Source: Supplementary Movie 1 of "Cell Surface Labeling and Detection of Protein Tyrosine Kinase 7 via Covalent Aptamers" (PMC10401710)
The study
The authors make "covalent aptamers", short DNA strands that bind a chosen protein and carry a reactive group designed to transfer a biotin tag onto lysines of that protein. The target is PTK7, a transmembrane receptor pseudokinase used as a cancer marker; the aptamer is directed at its extracellular part.

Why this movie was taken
It accompanies the live imaging of tagged PTK7 in cells. According to the text, mouse NIH3T3 fibroblasts were transfected with PTK7 fused to cyan fluorescent protein, incubated with the biotin-transferring aptamer (250 nM) for 1 h, then briefly (5 min) with neutravidin carrying the red dye tetramethylrhodamine (TMR), which binds biotin. Single panel; only a red channel is visible, presumably TMR; the CFP channel is not shown. Cells not expressing the fusion may be present but unseen. The related still images were taken 0 h and 2 h after staining at 37 °C. No clock or scale bar is visible in the frames supplied; frame interval and total duration are not stated.

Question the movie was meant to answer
Where is the red signal in the cell after staining, and does its distribution change over time?

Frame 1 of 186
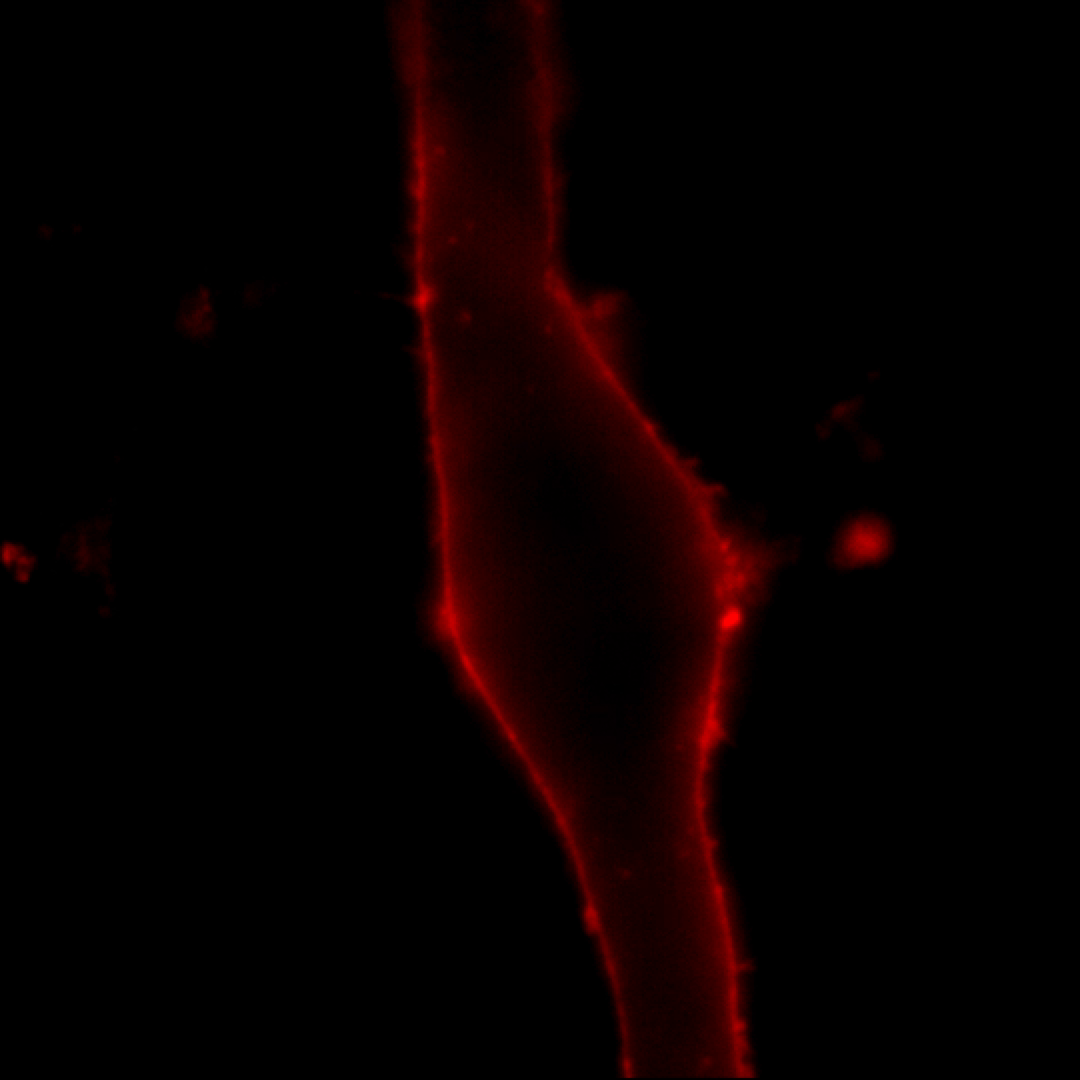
This fibroblast displays PTK7 across its plasma membrane, and its TMR signal is still almost entirely at the surface. PTK7 spans the membrane once; its extracellular part binds Wnt-pathway partners and helps control cell polarity and migration, while its kinase-like domain inside is catalytically inactive. The aptamer docks on the outer part and is designed to leave biotin covalently on nearby lysines, so the tag should stay with the receptor after the DNA leaves. Neutravidin is too large to cross an intact membrane, so a 5-minute pulse marks mainly receptors exposed at that time, and the movie can then follow where that cohort goes: lateral diffusion, retention, shedding or endocytosis. Neutravidin has four biotin sites, so it could cross-link receptors and itself promote uptake.

The signal forms a thin, nearly continuous line along the spindle-shaped body and both processes, and covers small surface projections and a ruffle-like patch on one flank, which suggests labelled receptor spread over the whole surface. The broad central region, probably including the nucleus, is dark. A few faint dots inside the processes could be early endosomes or membrane above or below the focal plane. The bright spot at the flank may be clustered receptor or stuck reagent. Without the CFP channel, the signal's match to PTK7 is inferred.

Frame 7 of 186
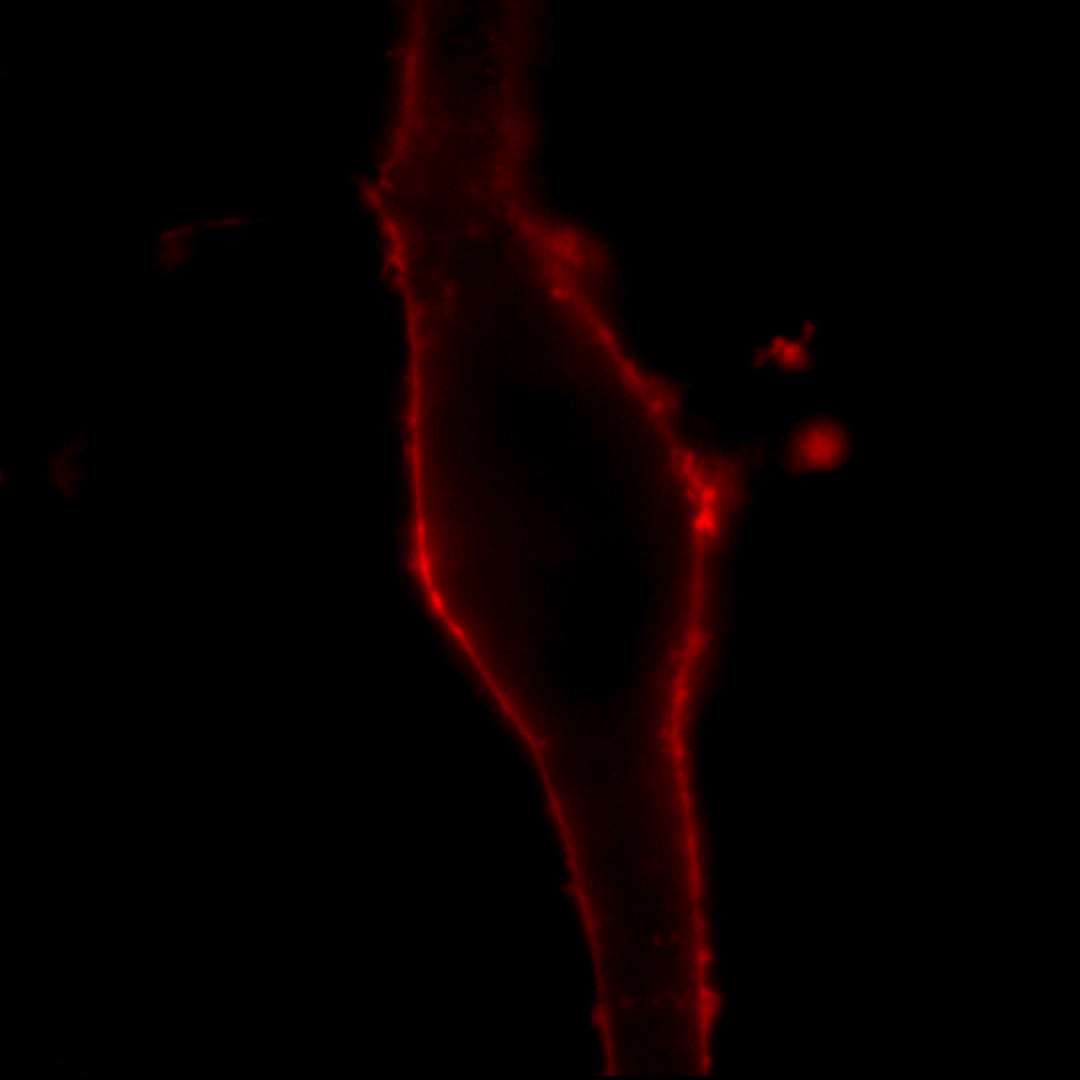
The fibroblast is still holding most of its tagged receptor at the surface while it remodels that surface. Membrane folds on the flank where the upper process joins the body have become broader and brighter, and the opposite edge there now bulges and carries short, rough projections. Actin-driven ruffling probably reshapes the membrane and carries labelled PTK7 along with it; extra membrane stacked in a fold would brighten the signal without any new receptor. The shift of the whole cell is mostly field drift, since material outside moves similarly, so it is not evidence of migration.

The bright spot on the flank now appears as a small group of spots within the ruffled patch, which fits receptor clustering, perhaps through neutravidin cross-linking, or folded membrane. The body interior remains dark. The few dots inside the lower process could be early endosomes or surface folds, and a change of focus could expose either, so substantial uptake is not yet evident.

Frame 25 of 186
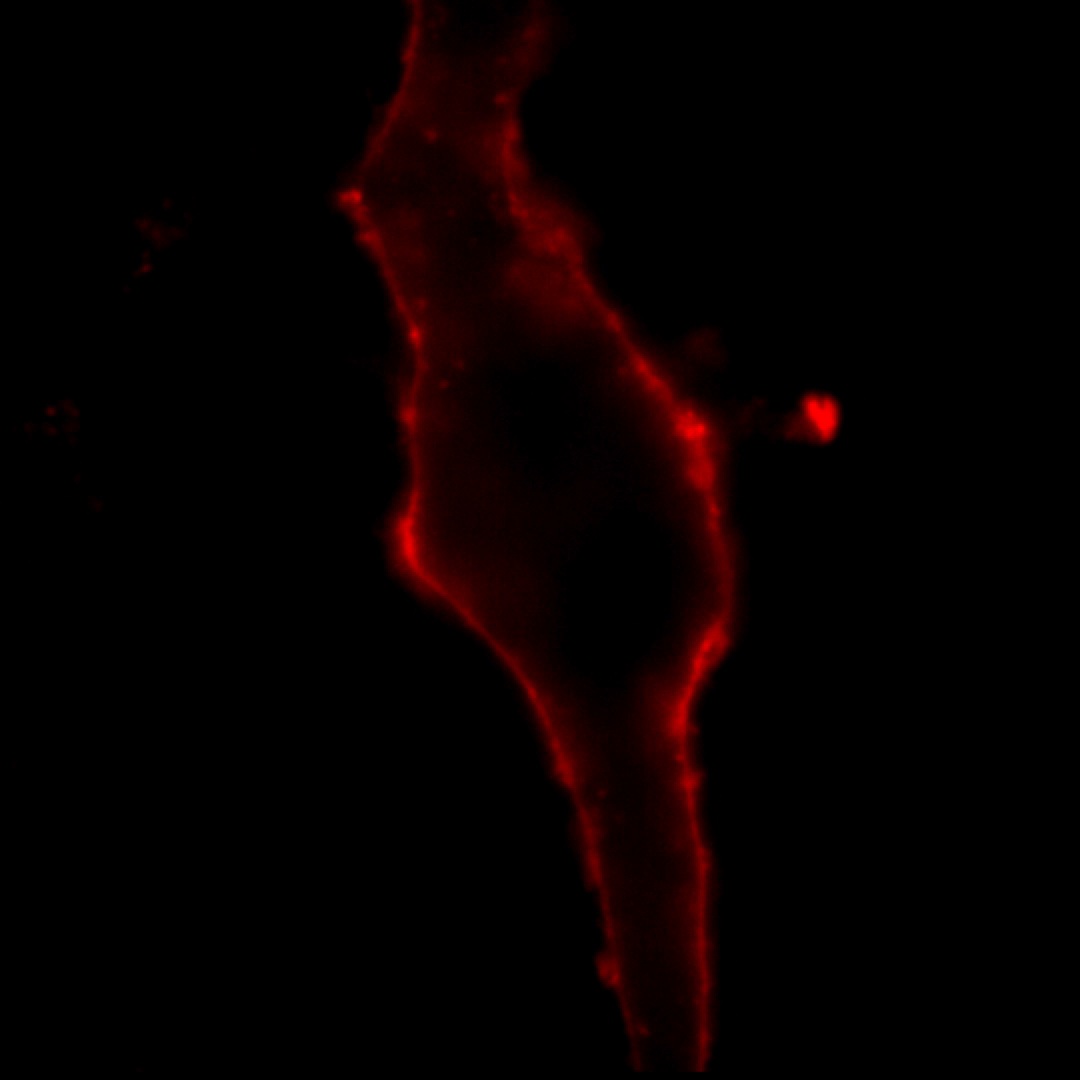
The fibroblast still carries most of its tagged PTK7 in the plasma membrane, but its outline has become more angular. Most of this change comes late in the interval: one edge of the body curves inward between two bright corners, while the opposite flank bulges beside the dark region that is probably the nucleus. Inward-curving edges between corners are typical of fibroblasts pulling with actomyosin between adhesions, so the cell may be contracting. Material outside the cell also changes appearance, however, so a focal shift towards the substrate could account for part of this.

The ruffle on the flank no longer projects as far, and its bright spots now lie along the edge, as if the fold had flattened back into the surface with its receptor. More small dots appear inside the upper process and adjoining body. They could be the first endosomes carrying PTK7, or patches of lower membrane brought into focus; the diffuse patch inside the upper fold is probably membrane cut obliquely.

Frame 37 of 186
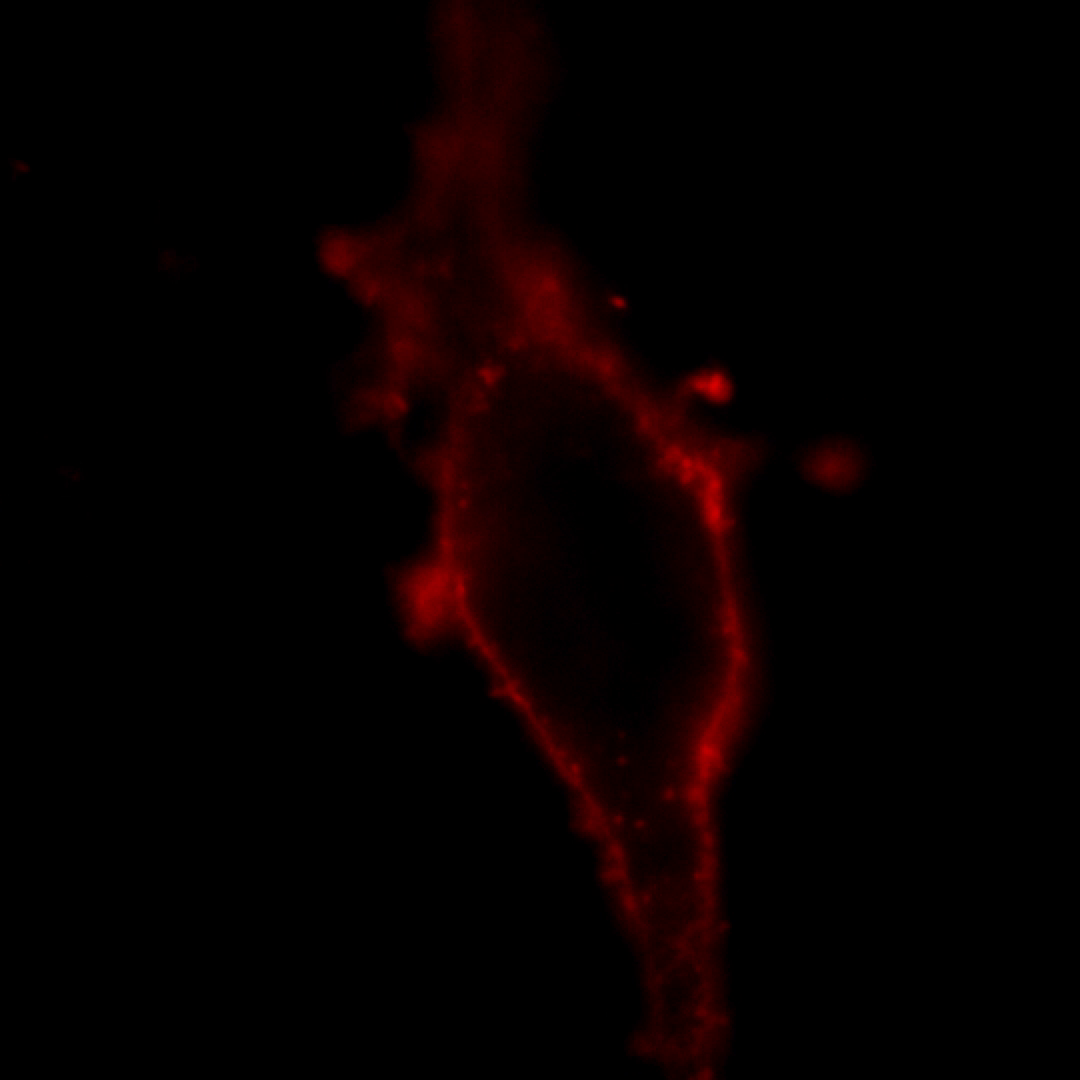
The fibroblast still holds most of its tagged PTK7 at the cell surface, and its body interior stays dark. Much of the new appearance comes from a focal shift late in the interval, probably upward. The upper process and both corners on the inward-curving flank blur, as does the material beside the cell, while the body keeps a fairly sharp, narrower, set-in outline, as expected for a thick centre above low, spread margins. This makes the narrowing weak evidence for contraction.

Before that blur, the inward-curving edge had already become scalloped, with fine spikes at its corners and a small gap beside it. These could be retraction fibres left as the edge pulls back, or small ruffles. On the opposite flank, a faint patch resolves into a knobbed projection carrying tagged receptor, either a rising membrane fold or one brought into focus.

More dots and a mottled texture appear in the lower process. They may be early endosomes, but a plane grazing a rough upper membrane would look similar, so uptake remains unproven.

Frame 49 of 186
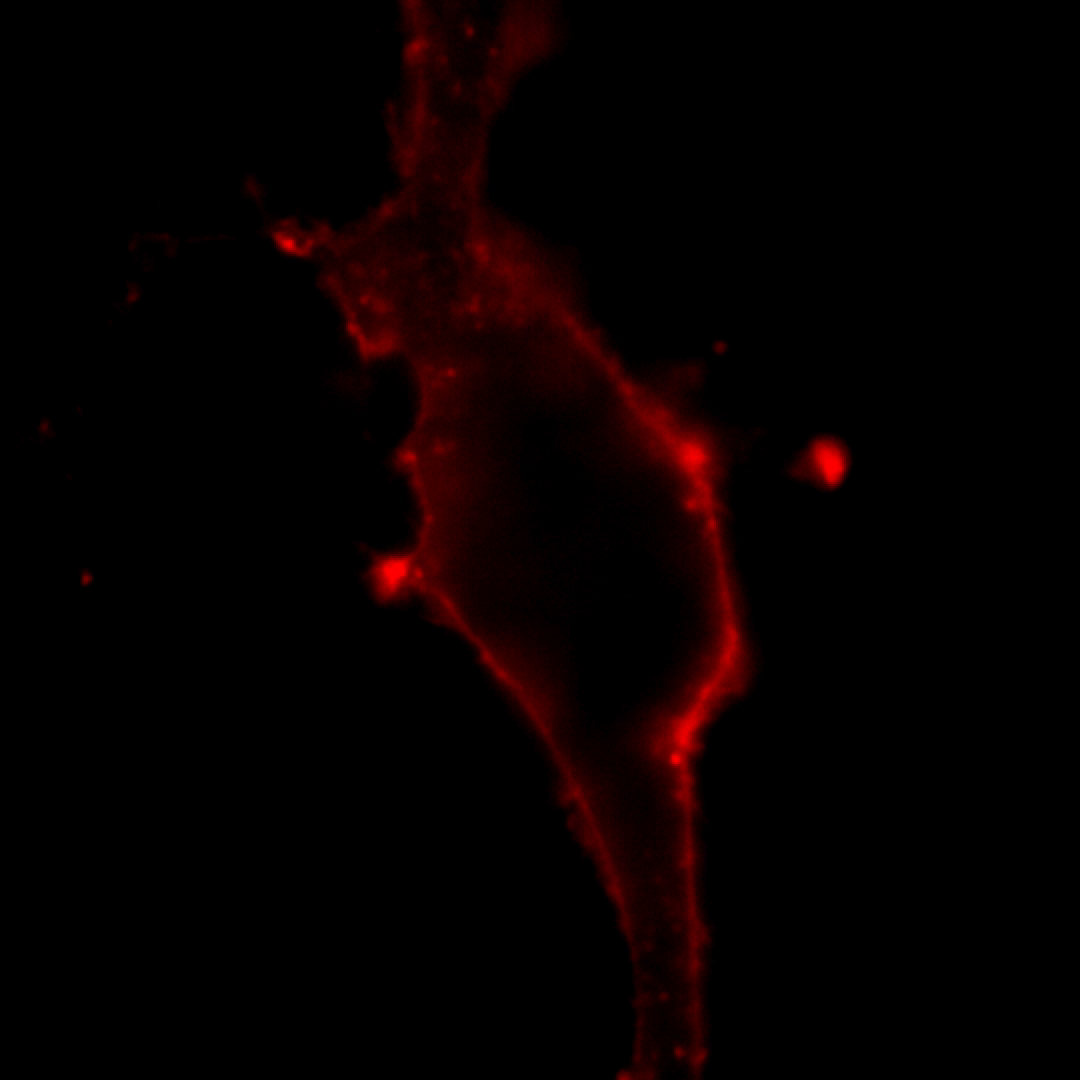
The fibroblast keeps its tagged PTK7 mainly in the plasma membrane, and the return of a lower focal plane shows its spread margins again. The body regains its breadth and its two sharp corners, so the earlier narrowing was mostly focal. The inward-curving edge is now drawn as a clean arc between those corners, with a small knob partway along it later in the interval. That shape fits a tensed actomyosin edge held at adhesions, although neither is labelled.

Beyond the upper corner, a faint thread and scattered dots carry signal outside the cell. They may be retraction fibres and membrane fragments left on the substrate, which would take tagged receptor with them, or stuck reagent.

Most of the dots near the top of the lower process disappear with the focus change, so they lay at a higher level, either upper-surface folds or vesicles. Dots are now clearer in the upper process and fold, but lower membrane could produce them too. The dark body interior still argues against large-scale uptake.

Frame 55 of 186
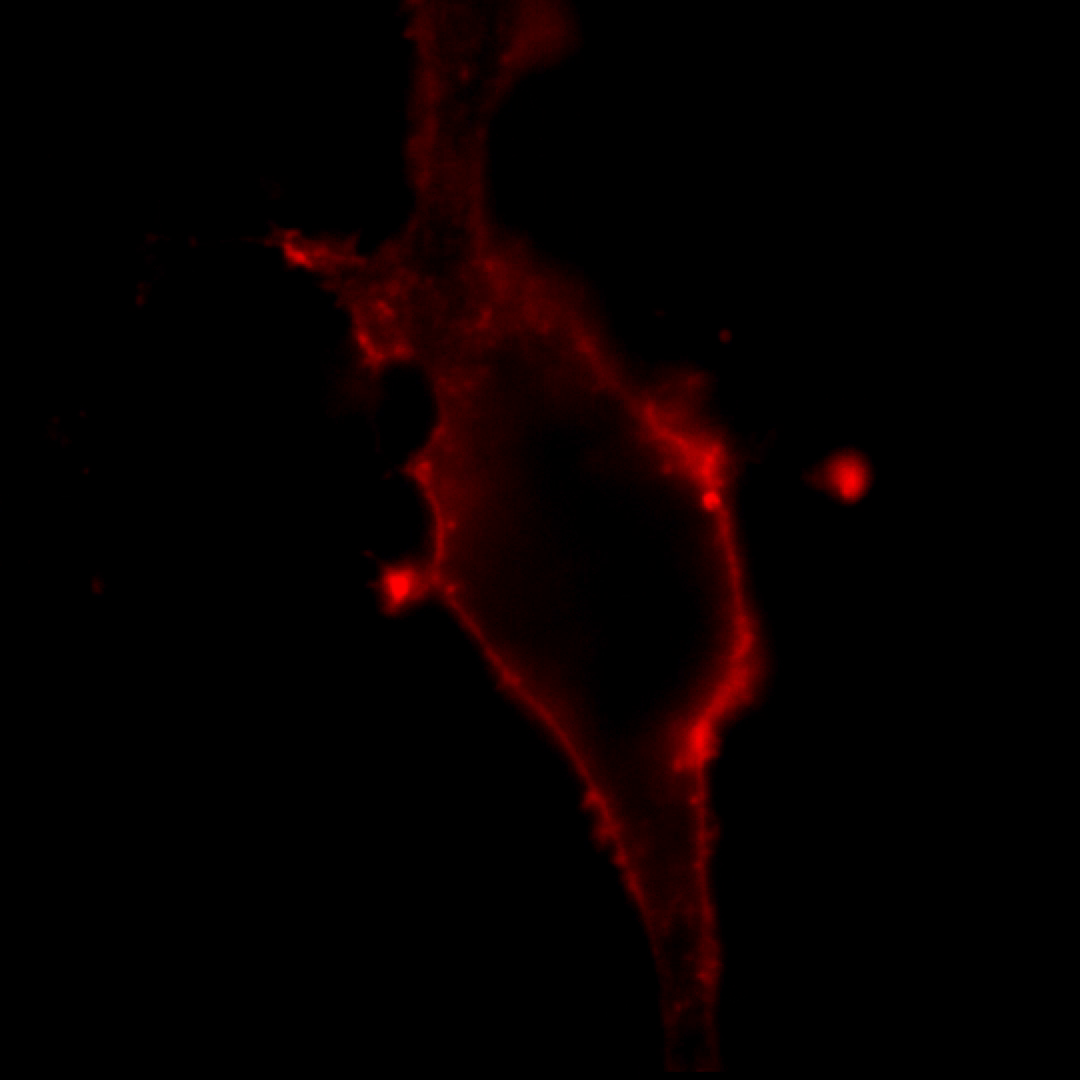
The fibroblast appears to be pulling its inward-curving edge further in while the corners stay put, and most of its tagged PTK7 is still in the plasma membrane. The two corners move about as far as the faint dots on the substrate, which is just drift, but the edge between them retreats further. The lower corner is left as a bright knob on a narrow neck, and the small knob partway along now divides the edge into two arcs. That is what contraction between anchored points would produce. The substrate dots have also dimmed, so a slight upward focal shift may exaggerate the retreat and the narrower lower process.

On the opposite flank, the membrane fold widens, probably by ruffling. A dot near the membrane just below it is now rounder and brighter. It could be a vesicle, a receptor cluster or a fold seen end-on; a still picture cannot separate these. The lower process edge carries coarser knobs of tagged membrane. The body interior stays dark, so large-scale uptake is still not seen.

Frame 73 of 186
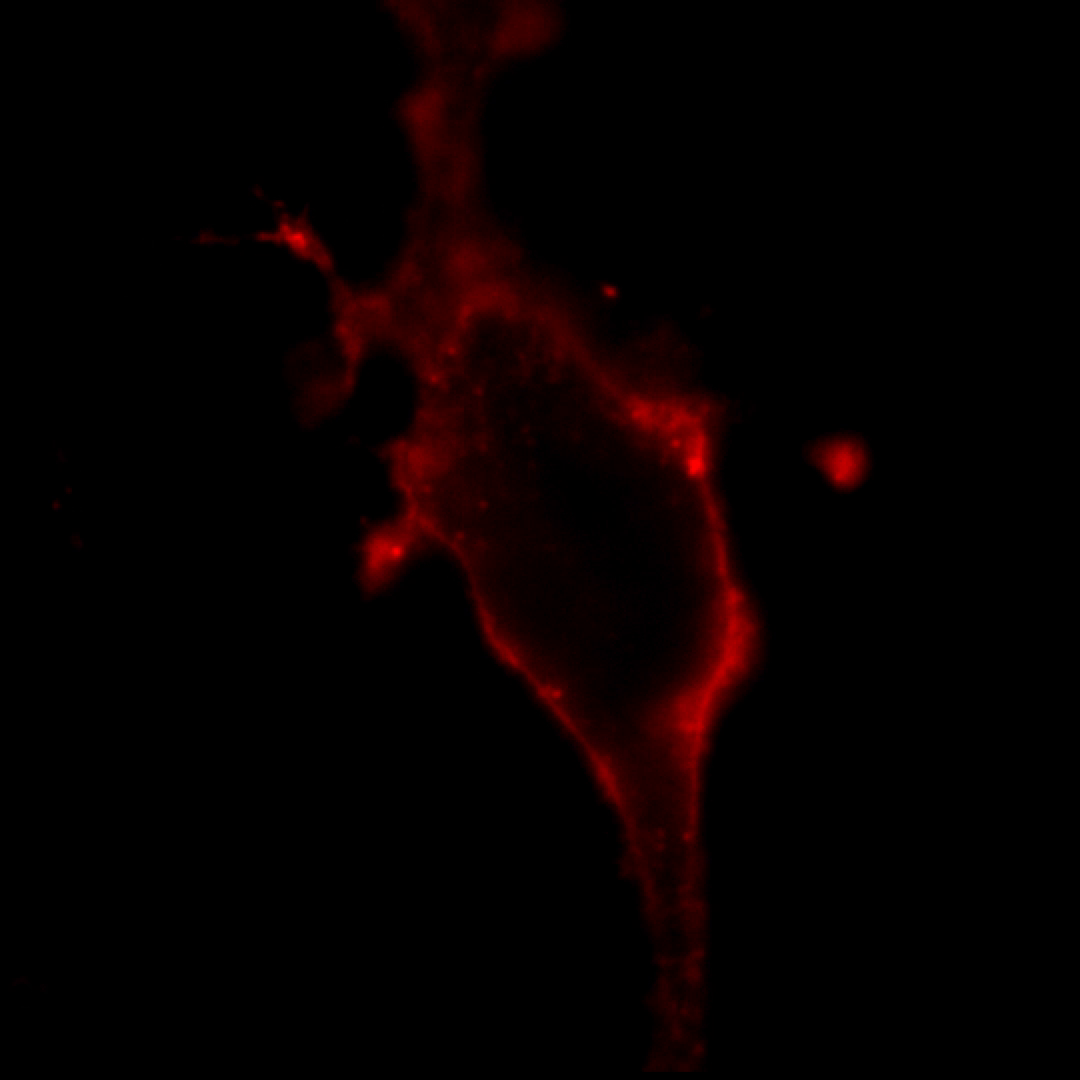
The fibroblast remodels its margin and draws in a little, while most of its tagged PTK7 stays in the plasma membrane. Small, separate dots now appear inside the upper body and just behind the scalloped edge, becoming clearer late in the interval. Early endosomes would look like this, and the body outline stays sharp around them. The focal plane is rising, however: the upper process blurs and the bright body outside the cell dims. Folds on the upper membrane entering the plane are therefore at least as likely. No dot can be followed leaving the surface, and the share of signal lying well inside the outline stays near a quarter, so the dots are not evidence of net uptake.

The upper corner draws out into a thin arm with filaments at its tip, and the edge below the lower corner turns from straight to inward-curved, as tension between anchored points would produce.

The flank ruffle resolves into granules, then compacts. The round dot beneath it stays at the membrane throughout, which favours a surface cluster or fold over an inward-moving vesicle.

